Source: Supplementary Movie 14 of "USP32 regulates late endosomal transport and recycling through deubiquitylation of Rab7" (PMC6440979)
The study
The authors deplete USP32, an enzyme that removes ubiquitin from proteins, from cultured human cells by siRNA, and test what this does to late endosomes and to Rab7, a small GTPase on the late endosome membrane.

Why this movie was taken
It is the USP32-depleted condition (siUSP32_2) of a live-imaging comparison; a separate movie shows control siRNA. Cells are MelJuSo (human melanoma) stably expressing GFP-Rab7 (green, marks Rab7-carrying membranes) and labelled with Lysotracker DeepRed (magenta, acidified compartments); overlap looks white or pale. This is a single-panel zoom on a small region selected from a larger confocal time-lapse, 5 s per frame; the file has 60 frames, so about 5 min if all are consecutive. No clock is printed. The white bar is given as 10 µm in the movie legend, but the related figure's zooms have 5 µm bars, so the scale of this crop is unsure.

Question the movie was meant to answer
In cells depleted of USP32, what happens over time to any buds and tubules on GFP-Rab7-positive endosomes: do they form, change, separate or stay attached?

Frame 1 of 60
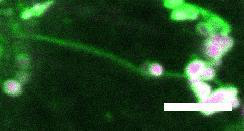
Late endosomes in this melanoma cell sort cargo: proton pumps acidify the lumen for degradation, while membrane and receptors to be spared can leave through buds and tubules. From other work, active GTP-bound Rab7 on the outer membrane recruits effectors such as RILP, which links to dynein, retromer for cargo retrieval, and the tethers that prepare fusion with lysosomes. Extruding a tubule usually needs motor pulling along microtubules, and releasing it needs scission. Ubiquitin on Rab7 could alter which effectors bind, so depleting USP32 tests whether these carriers still form and separate.

At the start, a tubule is already present. GFP-Rab7 marks a thin strand, more than two scale-bar lengths long, running from a cluster of acidic endosomes toward Rab7-positive membrane on the far side. The strand has little Lysotracker signal, as expected of a tube too narrow to hold much acidic lumen, though it may also be less acidic. The clustered endosomes keep acidic cores inside Rab7 coats, so acidification persists without USP32, while some neighbouring Rab7 compartments show little Lysotracker. A small acidic endosome sits on the strand, either part of it or merely travelling alongside. One frame cannot show whether the tubule is growing, stalled or continuous with the cluster.

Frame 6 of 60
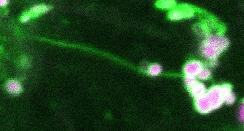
The tubule neither separates nor visibly extends over these 25 s (at 5 s per frame). The GFP-Rab7 strand keeps its gently curved course and still meets the acidic cluster, with no gap opening along it. That suggests something holds it stretched, probably attachment to a microtubule or an anchor at its far end, since an unsupported membrane tube tends to shorten under its own tension. The pause may mean that scission is delayed, but 25 s is too short to call it a block.

The small acidic endosome on the strand also stays in place, which weakens the idea that it is travelling past. Motor-driven endosomes in other work often cover a micrometre in a few seconds, so this one is probably tethered to the tubule or part of it. The clustered endosomes shift slightly as a group and keep their acidic cores, consistent with their being held together. Near the strand's far end, an elongated Rab7 compartment draws its tapered tip out into a thin process by 15 s, then withdraws it to a short taper within 10 s. Short tubules can therefore still form and be reeled back in, probably as a motor pulls and lets go, and this one is withdrawn rather than released.

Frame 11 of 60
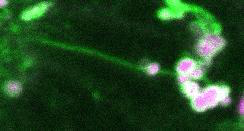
The tubule stays attached at the acidic cluster while the cluster creeps toward the small endosome on it, shortening the stretch between them. The GFP-Rab7 strand does not buckle, so membrane has probably flowed back into an endosome at one end, as expected of a tube under tension. Alternatively, the cluster is being pushed or pulled along the same track. No gap opens, so there is still no sign of scission, though 50 s remains a short watch.

A faint Rab7 vesicle in the open cytoplasm rests, jumps within one 5 s step, then rests again. If it is one vesicle, this stop-and-go motion suggests motor transport still works nearby, making a general arrest a poor explanation for the stable tubule.

In the largest clustered endosome, two acidic cores become one elongated core, perhaps because lumens merged, though a tilt through the focal plane could look the same. The Rab7-rich, Lysotracker-poor lobes beyond the cluster also change shape while remaining joined.

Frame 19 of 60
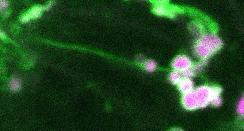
A Rab7-rich, Lysotracker-poor bud beyond the acidic cluster pushes out, rounds up on a narrower neck, then draws back into its parent lobes within these 40 s. A neck forming without release suggests that membrane can still be shaped while scission fails or is not triggered, though the neck could simply have tilted out of view. The small acidic bud on the largest endosome likewise keeps contact with it.

The tubule also holds, following the cluster as it drifts toward the tubule side. The small endosome on it stays close to both the strand and a paler neighbour, which supports tethering. Within the cluster, a compact acidic endosome becomes a faint, elongated bridge toward the larger endosome above, perhaps by stretching or partly leaving focus.

The elongated core described at frame 11 again looks two-lobed, with unequal Lysotracker, so complete merging of lumens now seems less likely than closely pressed or narrowly joined compartments.

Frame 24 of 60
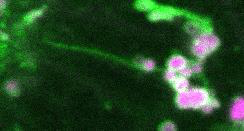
The largest acidic endosome remodels its budding side without releasing anything. Its broad Rab7-rich cap draws out into a taper within about 10 s, while the small acidic bud slides underneath, and both remain in contact with the parent at the end. Membrane here is still fluid enough to be reshaped, probably by motor pulling, yet reshaping does not lead to separation. A faint Rab7 strand also becomes clearer, arching from this endosome toward the middle of the cluster, perhaps a second tubule that was partly out of focus. The faint bridge described at frame 19 now contains a distinct acidic bead, so it was not simply one stretched endosome.

The tubule holds at the cluster end, which keeps closing on the small endosome. Its far end, however, becomes traceable only short of the neighbouring Rab7 membrane. It may have lost its anchor and begun retracting, or dipped out of focus; slow shortening without rapid recoil leaves both possible.

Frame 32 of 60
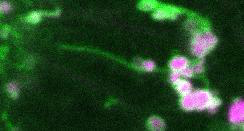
The tubule loses length from its far end while its cluster end holds. That end draws back gradually over these 40 s while the small acidic endosome barely moves, favouring slow retraction over the focus dip considered at frame 24. The strand also bows more, as if no longer pulled straight; drag from microtubules or a membrane coat may prevent rapid recoil. The cluster has stopped closing and backs away slightly, yet faint GFP-Rab7 still spans the gap, so scission is not evident.

The elongated Rab7 compartment near the tubule's far end first becomes compact, then extends a thin process with a swollen tip within about 15 s. Tubule formation therefore still works without USP32, probably by motor pulling.

On the largest endosome, the small acidic bud protrudes further, then tucks back beside a blunter Rab7 cap. As with the earlier bud, extension is reversed rather than completed by release. Its core again looks two-lobed, and the second, arched strand persists.

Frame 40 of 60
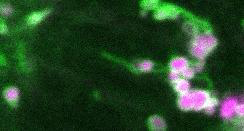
The tubule system now turns over quickly, but it collapses back toward its root instead of visibly releasing a carrier. After its slow shortening, the original tubule loses about 0.8 of a scale-bar length within 10 s (roughly 0.8 µm/s if the bar is 10 µm), leaving a stub beside the small acidic endosome. As it falls back, a second GFP-Rab7 strand emerges along the other side of that endosome, shoots far outward within about 10 s, then shrinks over the next 10 s. A motor probably pulled it out and lost its grip, letting membrane tension reel it in; no loose piece is seen off either tip, though one carried away between frames remains possible. By the end the second strand can no longer be made out, while the original stub has lengthened again a little. The drag proposed at frame 32 therefore cannot generally prevent fast recoil. Faint Rab7 continues past the small endosome to the cluster, so the strands may be rooted there rather than in the endosome.

The elongated Rab7 compartment also withdraws its thin process into a taper. The arched strand and the small acidic bud on the largest endosome stay attached. In the open cytoplasm, two faint Rab7 spots lie touching, then move apart within about 15 s. They were probably separate just before they touched, and the resting one keeps its brightness throughout, so this looks like one vesicle visiting another and leaving, not fission.

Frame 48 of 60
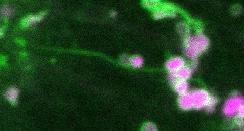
The tubule system pauses, then fires again. For about 25 s the GFP-Rab7 stub barely changes, apart from dimming; within the next 10 s a strand spans the cytoplasm to the Rab7 membrane on the far side, and it remains extended 5 s later. A motor has probably re-engaged a microtubule, since the strand follows roughly the original tubule's route, though an existing tube swinging into focus could also appear suddenly. Repeated extension without visible release fits working tubulation with inefficient scission.

The strand now runs clearly beneath the small acidic endosome and on to the cluster, so this endosome and its paler neighbour more likely sit on a tubule rooted in the cluster than form its base.

A faint cytoplasmic Rab7 vesicle makes two long steps in the strand's outward direction (each about 0.7 to 0.8 µm/s if the bar is 10 µm). What is probably the same vesicle reappears 15 s later close beside the far part of the strand, having moved little, so transport works. The largest endosome's bud stays attached, while its arched strand fades, by retraction or defocus.

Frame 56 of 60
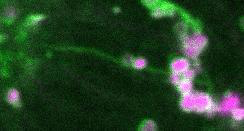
The re-extended tubule now holds for roughly 30 s instead of collapsing as the earlier fast strand did. GFP-Rab7 still runs past the small acidic endosome to the cluster, so no release at the root is evident. The faint cytoplasmic vesicle probably docks on the strand: within one 5 s step it vanishes from beside the tube and a Rab7 bead appears on the neighbouring stretch, brighter than vesicle or strand alone, with faint strand continuing beyond it at first. The bead then marks the visible far end through the hold. Now it lies just off the strand's end and has dimmed to about the vesicle's earlier brightness. That favours a vesicle undocking over a bent tip or a freshly cut piece of tubule, although one frame cannot decide.

The largest endosome's bud also stays attached, but now bridges to a strongly acidic neighbour that has moved closer. Their acidic cores remain distinct, so this is probably contact or docking rather than full fusion. The arched strand became clearer again before dimming, so its earlier fading was more likely defocus than retraction.

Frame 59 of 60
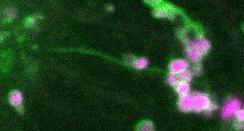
The tubule's root holds, but the GFP-Rab7 bead parts from its far end rather than leading it outward. The bead that lay off the strand's end realigns with it within 5 s, then advances outward over the next 10 s while the strand's visible end stays behind and slips back slightly. By now a gap of about a fifth of a scale-bar length, with no detectable strand, lies between them. This fits a docked vesicle moving off along the same track better than a motor-bearing tip, though scission of a small tip piece, or a stretch of tube out of focus, remains possible. The strand still runs past the small acidic endosome to the cluster.

The largest endosome's contact with its acidic neighbour loosens as the neighbour moves off. Each keeps its own core and the bud stays with its parent, so this was brief contact, not fusion. A lone acidic endosome also draws out its Rab7-rich, Lysotracker-poor bud into a longer tail that stays attached.

Over nearly 5 min, buds and tubules form, lengthen and retract, and none of those followed clearly separates from its parent; the bead is the one ambiguous case. This fits inefficient release, though attributing it to USP32 loss needs comparison with control cells.

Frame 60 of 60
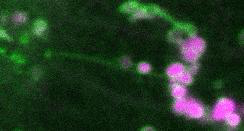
The last step cannot be read as an ordinary 5 s of endosome behaviour, because everything changes together. The cluster shifts toward the tubule side, Rab7 membrane beyond the tubule's far end shifts the opposite way, toward the cluster, Rab7 signal drops throughout, and both the arched strand and the lone tailed endosome go out of view. Refocusing, cell movement or a skipped interval would explain this better than many separate membrane events, so the fate of that endosome's tail is unknown.

The tubule is still present, with faint GFP-Rab7 passing the small acidic endosome and reaching the cluster. The bead again lies against its far end, so the gap at frame 59 has closed: either the bead redocked, or the tube between them had only been out of focus. The strand runs straighter, but with its surroundings moving too, this does not show that membrane tension shortened it.

The paler neighbour lies further from the small acidic endosome, though both remain along the strand, so they are probably held to it independently. The largest endosome and its acidic neighbour keep distinct cores with faint membrane between them. Overall, remodelling continues without clear tubule release.

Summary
Late endosomes sort cargo by keeping an acidic lumen while drawing membrane out into buds and tubules, which motors can extend and scission can free. Here a GFP-Rab7 tubule, poor in Lysotracker, starts attached to a cluster of acidic endosomes and holds for about 90 s (frames 1–19). Its far end then retracts slowly while its root stays in place (about 95–165 s, frames 20–34), before most of the rest collapses within 10 s. Meanwhile a second strand shoots out and shrinks back within about 20 s (frames 35–39), and by 195 s (frame 40) only a stub remains. By 235 s (frame 48) a strand again spans the cytoplasm along nearly the original route. A small vesicle probably docks near its far end, stays about 30 s, then moves ahead of it; faint strand still reaches the cluster at 295 s (frame 60). Elsewhere a nearby Rab7 compartment twice extends a thin process and withdraws it (frames 3–6 and 30–36), a Rab7-rich bud necks and withdraws (frames 11–19), and the largest endosome's bud protrudes and tucks back. Endosomes keep acidic cores throughout, and vesicles still move, so acidification and transport persist.

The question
Buds and tubules do form and change in USP32-depleted cells, but those followed stay attached or retract; none clearly separates. Frames 1–19 show persistence, 20–34 slow retraction, 34–40 fast collapse and a second brief strand, and 46–60 re-extension with faint Rab7 still reaching the cluster. The movie therefore answers the descriptive question partly. The nearest things to release are weak: a gap between bead and strand at frames 58–59 probably reflects a vesicle that had docked earlier, and the two cytoplasmic spots that part at frames 32–35 probably met just before. Dim strands and 5 s sampling could still hide scission, and the shift at frame 60 hides the lone endosome's tail. In the matching control zoom (Supplementary Movie 13), Rab7 appears mainly as small, separate, mobile vesicles, with one short rod-like tubule lying free and no long tubule held for minutes. That fits inefficient release here, but it is one crop of a different, sparser region, so linking the behaviour to USP32 or Rab7 ubiquitylation requires counts from many cells and rescue.

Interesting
1. The same tubule retracts at two speeds: about half a bar length over 70 s, then about 0.8 of a bar length within 10 s (near 0.07 and 0.8 µm/s if the bar is 10 µm). It later re-extends along nearly the same route. A shared microtubule, with variable drag or motor grip, could explain this. Confidence is moderate. Image microtubules and motors together, then add nocodazole or inhibit kinesin or dynein.

2. A small acidic endosome and its paler neighbour stay beside the strand for nearly 5 min while it retracts and re-extends, then lie further apart in the last frame, where the whole field shifts. They may be tethered to the tubule or to its track. Confidence is moderate for association, low for continuity. Test with volume electron microscopy or photoactivated membrane cargo.

3. Rab7 fades unevenly: the rims of the acidic cluster lose about a third of their signal by frame 59, the Rab7-rich, Lysotracker-poor lobes about a fifth, and the tubule only about a tenth, while Lysotracker in the cluster stays strong. Uniform GFP bleaching should dim all alike, so Rab7 may be leaving the acidic endosomes, although focus drift, clipping of the brightest membrane and replacement of the tubule could also contribute. Confidence is low. Use bleaching controls, FRAP and ratiometric pH probes.

